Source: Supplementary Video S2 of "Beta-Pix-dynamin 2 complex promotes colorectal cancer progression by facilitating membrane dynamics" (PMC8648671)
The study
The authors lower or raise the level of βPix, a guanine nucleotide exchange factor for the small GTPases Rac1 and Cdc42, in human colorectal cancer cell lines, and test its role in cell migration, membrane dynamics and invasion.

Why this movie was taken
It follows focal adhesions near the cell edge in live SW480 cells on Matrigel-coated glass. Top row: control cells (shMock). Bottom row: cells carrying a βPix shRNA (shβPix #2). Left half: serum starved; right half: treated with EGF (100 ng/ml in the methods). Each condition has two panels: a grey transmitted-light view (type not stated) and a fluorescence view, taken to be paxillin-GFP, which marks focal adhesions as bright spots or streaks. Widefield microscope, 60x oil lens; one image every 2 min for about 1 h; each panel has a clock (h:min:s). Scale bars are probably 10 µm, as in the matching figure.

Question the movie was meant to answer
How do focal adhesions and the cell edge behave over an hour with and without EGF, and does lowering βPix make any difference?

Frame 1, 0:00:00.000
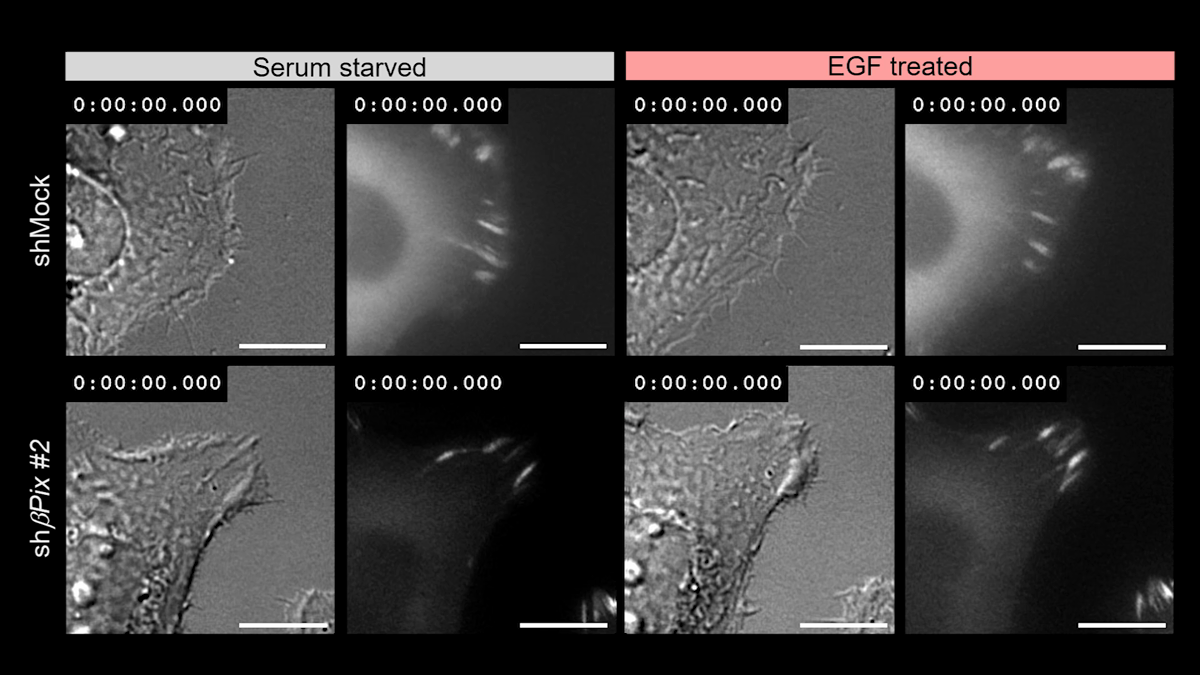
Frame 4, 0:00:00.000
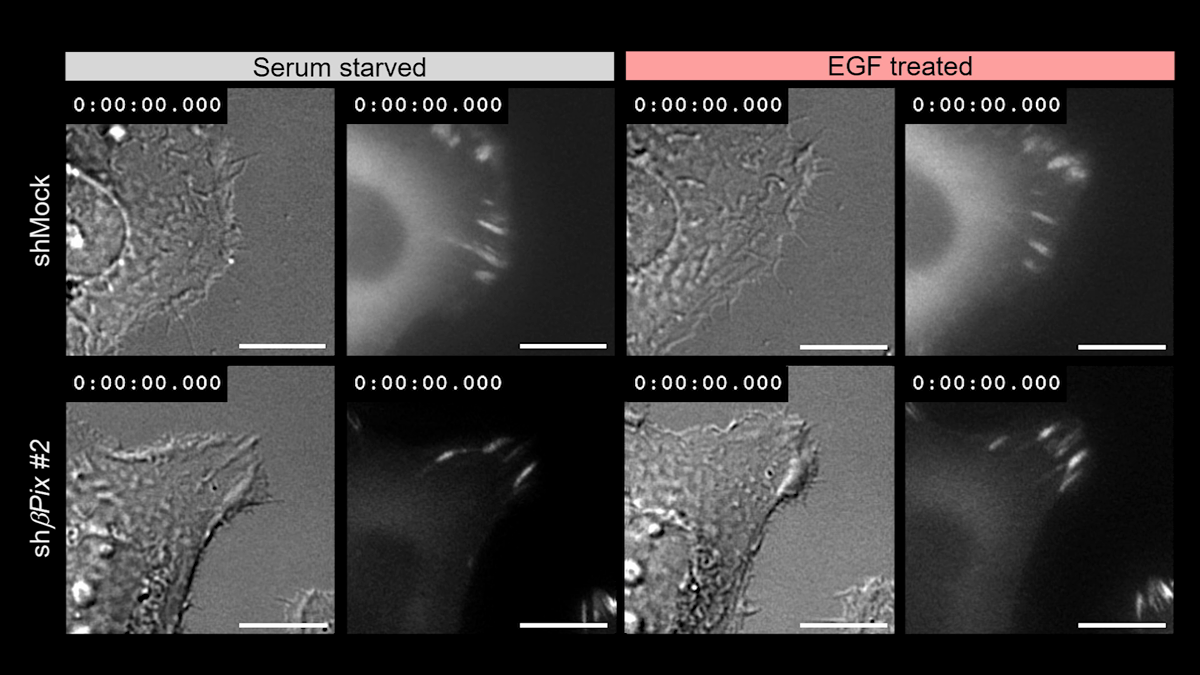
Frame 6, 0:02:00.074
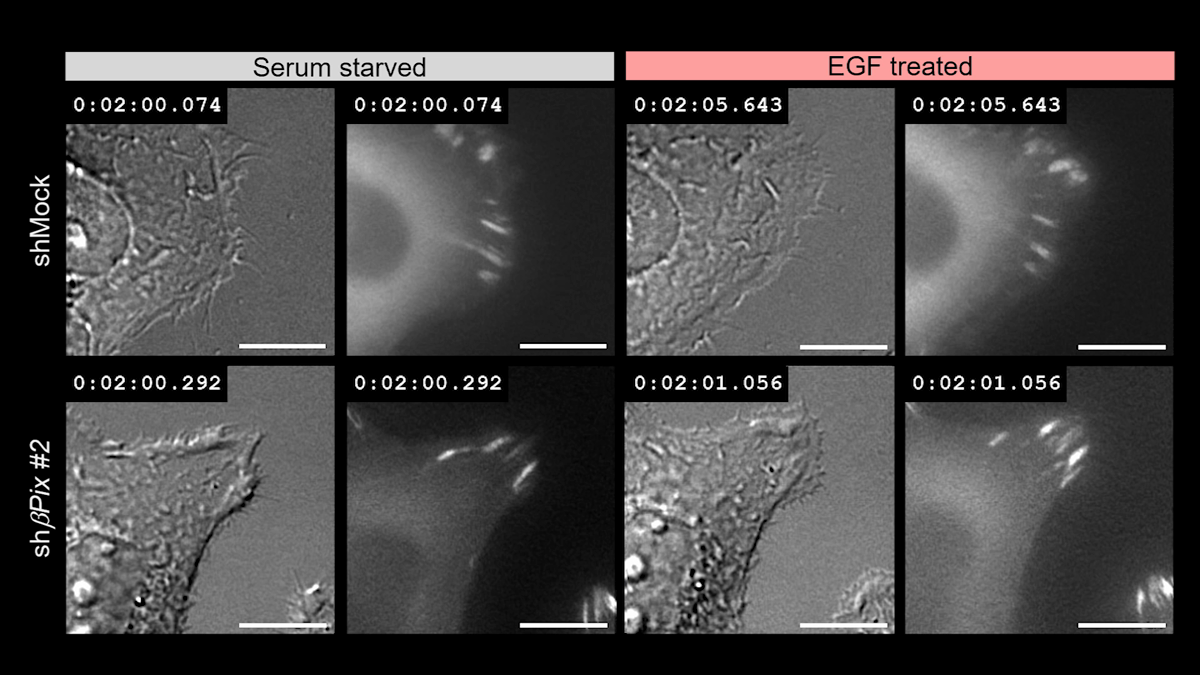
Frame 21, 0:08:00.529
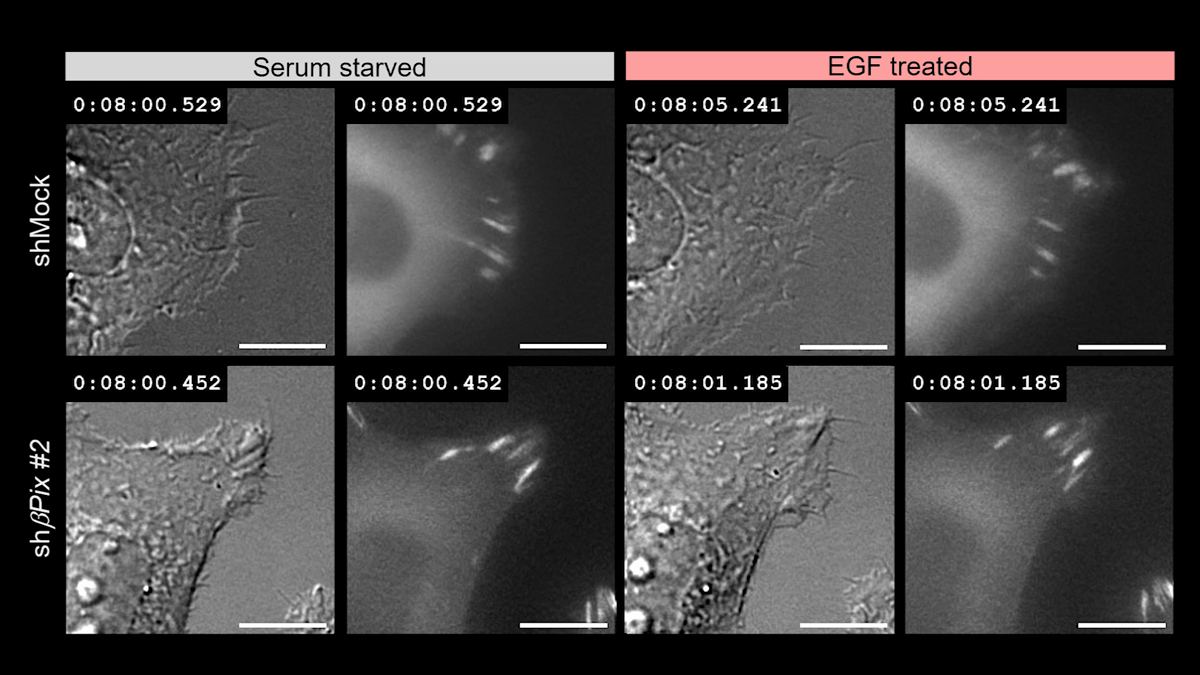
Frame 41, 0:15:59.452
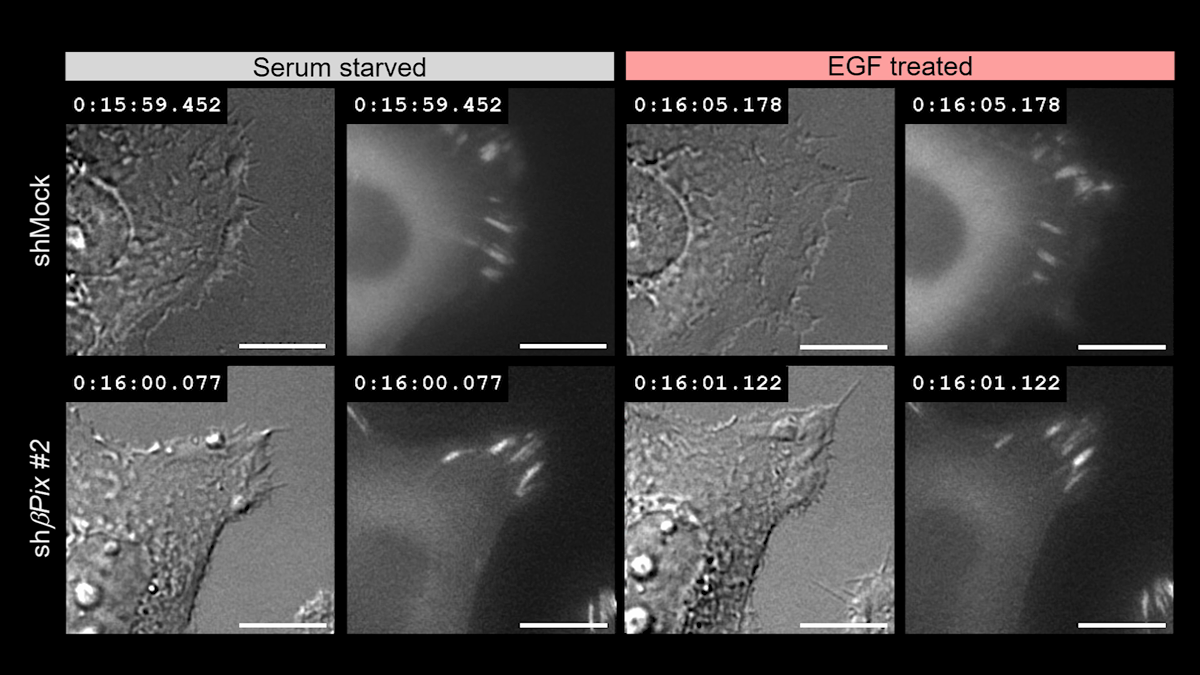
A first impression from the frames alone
The knockdown cell still loses adhesions under EGF; what it lacks is replacement, and its corner does not retract. The streak at the top of the corner starts about as bright as the brightest one and ends at a small fraction of it. Weaker streaks inside the corner also fade, while the brightest streak stays strong. The corner does not draw back for good and no new patch forms outside the cluster. Established background links βPix/GIT to adhesion turnover, so simple frozen adhesions would be expected after knockdown. This cell instead suggests that disassembly continues while assembly ahead fails, with the load possibly passing to one or two surviving streaks (inference). The high start-to-end pattern correlation in the summary may hide this, because the bright survivor would dominate it. The whole panel also dims, so bleaching or a focus tilt may contribute.

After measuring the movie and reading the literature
One adhesion fades in βPix-depleted cell under EGF
In the single βPix-depleted cancer cell filmed with EGF, one of five adhesions followed clearly fades and a second fades moderately while no new one forms outside the cluster; the paper's own figure shows this cell, and its many-cell data show both gain and loss slowed rather than gain alone.

Focal adhesions hold a cell down. EGF normally makes carcinoma cells extend their edge, build new adhesions and lose old ones. The first reader proposed that a βPix-depleted cell keeps losing adhesions but cannot replace them.

The test this needs, gain and loss rates in many cells, cannot be run here: there is one knockdown cell, and the other four movies carry no adhesion marker.

What is seen: of five corner streaks, one clearly fades and one fades moderately. The top streak's peak falls from 157 to 47, and its integrated signal from 0.61 to 0.22 of its brightest neighbour, comparing two times when neither is clipped. Stable widths argue against defocus. The panel itself dims. Against cytoplasm, end-to-start values are 0.36 (top), 0.62 (left), 0.84 and 0.92 (inner, lower) and 1.30 (brightest), so the inner and lower fade is mostly dimming. No new patch forms outside the early footprint at three of four detection thresholds, where the EGF-treated control gains four to six; the lowest threshold gives one in this panel but is unreliable, since it also finds ten in the starved knockdown panel. The corner does not retract lastingly.

Two of my own readings failed when rechecked. I first saw slower loss in the knockdown; that came from near-zero control signal. With faint windows excluded, the two fading knockdown streaks fall as steeply as three old control streaks with EGF (-0.05 against -0.04 per min). I also first read the top streak as growing in the starved hour; against cytoplasm it is flat (0.95).

The source paper shows the scene and holds the missing test. Figure 2a marks this fading streak and its survivor. Figure 2b plots the rates separately: with EGF, knockdown cells have lower assembly and lower disassembly than control, and neither is zero. So 'not frozen' is already there, while normal loss with failed gain is not what those data show. Another paper cites βPIX knockdown work in which disassembly rather than assembly fell, the opposite asymmetry.

One detail remains. The top streak is level with its neighbour late in starvation and falls to 0.78 of it eight minutes into the EGF series. But the left streak faded more before EGF than after, and two of three starved control streaks fade without EGF. Load transfer is untested: the survivor's integrated signal is flat and clipped.

Verdict: a real fade of one streak, lesser in a second, in one cell; cause untested; already displayed by the authors.

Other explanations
1. Selective failure of assembly with normal disassembly (first reader). For: 0 new patches; the two fading streaks reach rates within the control range. Against: only 2 of 5 streaks fade, while 3 of 3 tracked old control + EGF streaks do; Fig. 2b shows both rates reduced; an earlier βPIX knockdown study, as described in PMC4106786, found disassembly reduced rather than assembly. About 10%.
2. EGF starts loss of a mature streak even with low βPix. For: the top streak is level with the brightest through the last 20 min of starvation (0.90-1.05) and falls to 0.78 by 8 min and 0.56 by 18 min of the EGF movie. Against: 1 of 2 streaks followed in both halves; the left one fell more in the starved hour (cytoplasm-normalised 0.40) than with EGF (0.62); the starved rise of the top streak vanishes after normalisation (0.95); 2 of 3 starved control streaks fall without EGF (0.46, 0.54). About 10%, can coexist with the best explanation.
3. Bleaching, focus or display scaling alone. For: it accounts for most of the inner and lower fade. Against: the ratio of neighbours changes 0.61 to 0.22 between unclipped frames at constant width. About 5% for the top streak; local tilt not fully excluded.
4. Load passes to the survivor. For: cytoplasm-normalised brightness 1.30. Against: its integrated signal is flat (30.4 to 28.9), clipping intervenes, and no force is measured. About 5%.

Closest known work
PMC8648671 (source, opened): nearest. Same cell and streak; population data show assembly AND disassembly reduced under EGF, differing from the selective reading.
PMC4106786 (opened, passages): RhoJ and GIT-PIX in endothelial cells; its discussion says Kuo et al. 2011 found βPIX knockdown reduces disassembly rather than assembly, the reverse of the first reader's asymmetry. Kuo et al. itself was searched for, not found and not opened.
PMC3459943 (opened, passages): in EGF-treated gastric carcinoma cells large zyxin-rich adhesions disassemble while new ones form in the extending periphery. Same: old adhesions lost with EGF. Differs: no βPix knockdown; replacement occurs.
PMC6686007 (opened, passages): paxillin S273/PAK1/βPIX and adhesion rates; not EGF plus knockdown.
PMC4420597 (opened, passages): βPIX drives focal complex formation in H1299 cells; no matching result in the passages read.
Left as new: only the possible onset of one streak's fade soon after the EGF series starts.

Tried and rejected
'Knockdown streaks fade at half the control speed': withdrawn; a near-zero-signal artefact (a check corrected by). 'The top streak strengthens during starvation': withdrawn; cytoplasm-normalised change is 0.95, and the 0-min starved background is clipped at black. 'All weaker streaks fade': inner and lower mostly follow panel dimming. Defocus: rejected by widths and sharpness. Cytoplasm normalisation alone was not trusted because panel gain jumps 61 to 95 in 2 min and the brightest streak clips; unclipped frames were used too. The control + EGF and control starved cluster regions had no clipped pixels at the six times sampled. Neighbour-cell adhesions clip and touch the panel edge, so were not a reference. The automatic tracker merged streaks and was replaced by hand seeds; the control's upper cluster was not tracked, so its three streaks per condition are a selection.

